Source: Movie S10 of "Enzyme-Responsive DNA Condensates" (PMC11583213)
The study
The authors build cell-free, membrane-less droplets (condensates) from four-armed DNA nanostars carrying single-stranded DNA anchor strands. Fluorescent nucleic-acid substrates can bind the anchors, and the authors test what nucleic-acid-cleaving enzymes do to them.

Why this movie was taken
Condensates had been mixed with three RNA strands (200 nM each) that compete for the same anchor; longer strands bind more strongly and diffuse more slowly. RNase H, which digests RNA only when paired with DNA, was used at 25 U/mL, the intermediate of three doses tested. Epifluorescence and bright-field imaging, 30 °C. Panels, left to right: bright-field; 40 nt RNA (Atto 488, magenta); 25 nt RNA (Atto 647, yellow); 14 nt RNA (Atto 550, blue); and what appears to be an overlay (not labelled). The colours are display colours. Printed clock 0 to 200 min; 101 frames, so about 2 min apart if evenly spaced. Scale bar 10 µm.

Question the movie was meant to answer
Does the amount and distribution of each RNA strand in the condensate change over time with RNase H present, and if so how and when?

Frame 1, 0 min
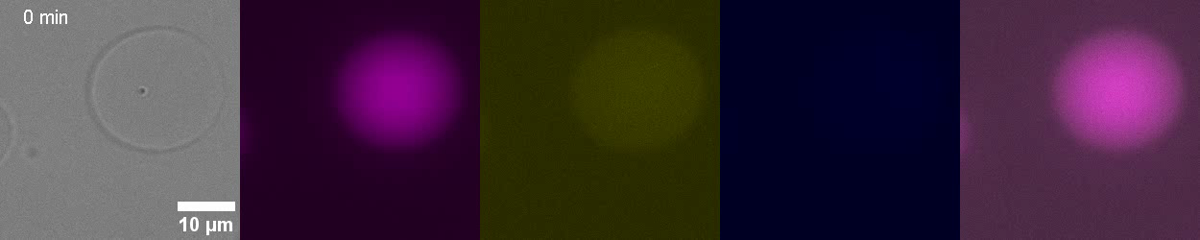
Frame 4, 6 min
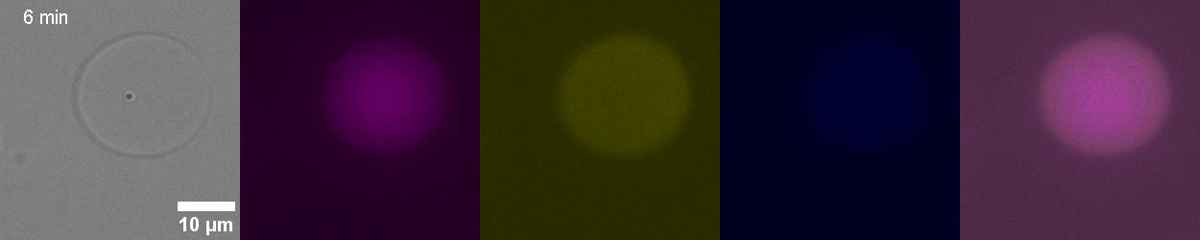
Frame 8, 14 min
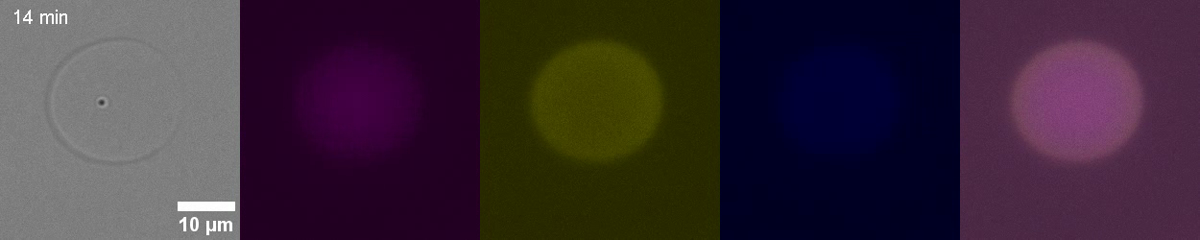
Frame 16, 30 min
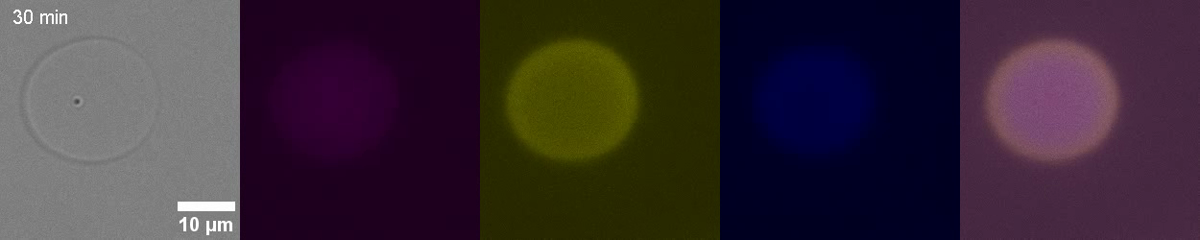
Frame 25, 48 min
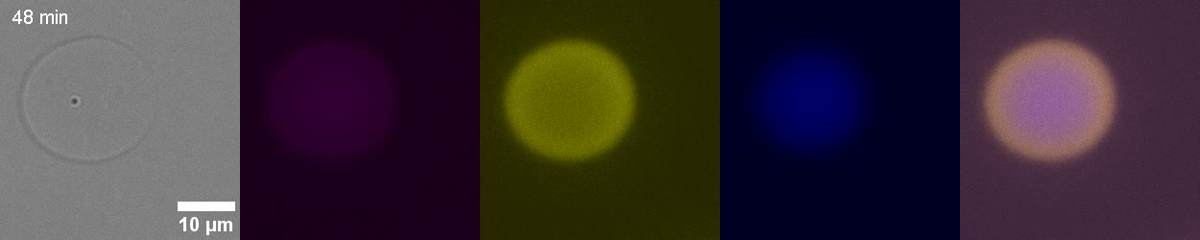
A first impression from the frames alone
Both replacement RNAs rise mainly after most of the 40 nt RNA has gone, so their rise may report fading enzyme activity. Seen: most of the 40 nt signal is lost by about 14 min, yet the 14 nt RNA stays faint until about 25-30 min and peaks near 56 min, and the 25 nt RNA makes most of its gain after 30 min. Established: RNase H cuts RNA only in hybrids, and a shorter strand should diffuse at least as fast as a longer one, so slow entry of the 14 nt RNA is not an easy explanation. Inference: anchors emptied early may have been refilled and cleared repeatedly while the enzyme was active, making the later gains a sign of its decline. After about 30 min the movie may then be mostly binding competition between two strands. Undyed 40 nt fragments that still block anchors would give the same delay.

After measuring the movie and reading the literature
Late refilling of droplets after their RNA is cut
In one filmed DNA droplet, two weaker-binding RNAs fill in mostly after an enzyme has removed the strongest one; the enzyme cutting newcomers until it fades is the likelier reason, but slow loading could explain much of the delay, and the source paper already plots it.

The tests that would settle the cause, adding fresh enzyme late or pre-aging it, cannot be run here. The one test I could add partly opposed the reading. If the 14 nt strand merely loaded emptied anchors at its enzyme-free speed, it would reach half its gain at 19-23 min; the filmed droplet took 29 min. Slow loading therefore explains much of the 14 nt delay.

What is seen, in 1 of 1 filmed droplet, is clear. The 40 nt RNA completes 80% of its loss by 12 min and 90% by 18 min. By 14 min the 14 nt strand has made 25% of its gain and the 25 nt strand 10%. The 14 nt peaks at 54 min; the 25 nt reaches half its gain at 58 min. Focus held and no frames were repeated. The 14 nt was not 'faint until 25-30 min': by 30 min it had half its gain.

Some evidence still favours cutting of newcomers. The 14 nt gains fastest at 35 min, whereas loading alone predicts 7-13 min. At the same dose, bound strands are destroyed with half-times of 1-2 min. The paper's mean of 195 droplets shows both short strands bump, dip until about 25 min and rise again, though the filmed droplet only slows. At 75 U/mL neither short strand returns, which could also mean they were used up. A long dark gap is clear in 1 of 3 mapped droplets.

Other results count against it. A 25 nt load at 25 U/mL stops incompletely digested within about 20 min, so the enzyme may fade too early to set a 50 min delay. Enzyme-free gain also accelerates. My kinetic model settled nothing. In bulk, short-strand digestion at 50 U/mL creeps on to 200 min, and an earlier paper sharing an author implies activity for hours.

I put cutting of newcomers as the main cause at 55% and slow loading at 35%. Blocking fragments are unlikely, because the short RNAs match the dyed end of the 40 nt (inference). The later phase resembles the enzyme-free displacement of 14 nt by 25 nt.

The paper states that the end state persists because the enzyme loses activity, and that at high dose the short strands are cut as they bind. It plots the delay and the dip but, in the text read, does not describe them and says the sites are filled 'rapidly'. What is left as new is a wording of the delay as an activity readout, for this one condition, unproven.

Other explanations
R1. Slow loading of emptied anchors, the enzyme fading early. For: points a, c and d above; 14 nt loading t50 15 min in the movie and roughly 30 min in Fig S4c; 25 nt loading of similar slowness in Fig S5c. Against: the late maximum rate, the Fig 3c dip, the dark gap in 1 of 3 maps, and S9 where 14 and 25 nt peak at 12 and 20 min without enzyme. About 35% as main cause; almost surely contributes.

R2. Undyed 40 nt fragments block anchors. Not tested here (needs a gel). Against: the 14 and 25 nt RNAs equal the dyed 3' end of the 40 nt, so dye loss implies that end has left or been cut; middle fragments could slow the 25 nt (inference). About 7%.

R3. Two-strand competition after about 30 min. Seen: 25 nt rim above core until about 60 min, 14 nt rim/core down to 0.32, like enzyme-free S9. It follows the delay; compatible with both the best explanation and R1.

R4. Optical artefact. Against; the authors' raw-data curve Fig 3c. Under 3%.

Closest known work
Nearest: PMC11583213 (source; opened). Same data, plotted; enzyme loss and cutting of newcomers are both stated. Left as new: only the wording of the delay and dip as a readout of falling activity, which is not proven here.

PMC9634797 (opened, passages): RNase H digestion of an RNA blocker delays strand displacement, tuned by dose, in a similar Tris/Mg buffer at 30 °C. There the delay ends when the blocker is gone, not when the enzyme fades; activity seems to last for hours.

PMC9523701 (opened, passages): short DNA strands enter DNA condensates first and are displaced by longer ones. Same late-phase competition, no enzyme in the passages read.

PMC13046739 (opened, passages): repeated RNA binding and RNase H cutting drives a DNA origami engine. Same bind-and-cut cycle, no condensate.

PMC10907372 (opened): searched words not found.

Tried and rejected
- Joint kinetic model of S9 and S10: with enzyme decay cost 1.03, constant enzyme 1.32, but unstable, poor on S9 (rms up to 0.19), implausible parameters. Inconclusive; not used as support.
- Delay of the 14 nt half-time as evidence by itself: rejected, a no-cutting null gives nearly the same time.
- Acceleration alone as proof of fading enzyme: rejected, S9 also accelerates.
- The 40 nt rebound in the movie as a clock: rejected, compression-like steps.
- Long dark gap as general: rejected, clear in 1 of 3 maps.
- Search for oxidative inactivation of RNase H: nothing relevant.

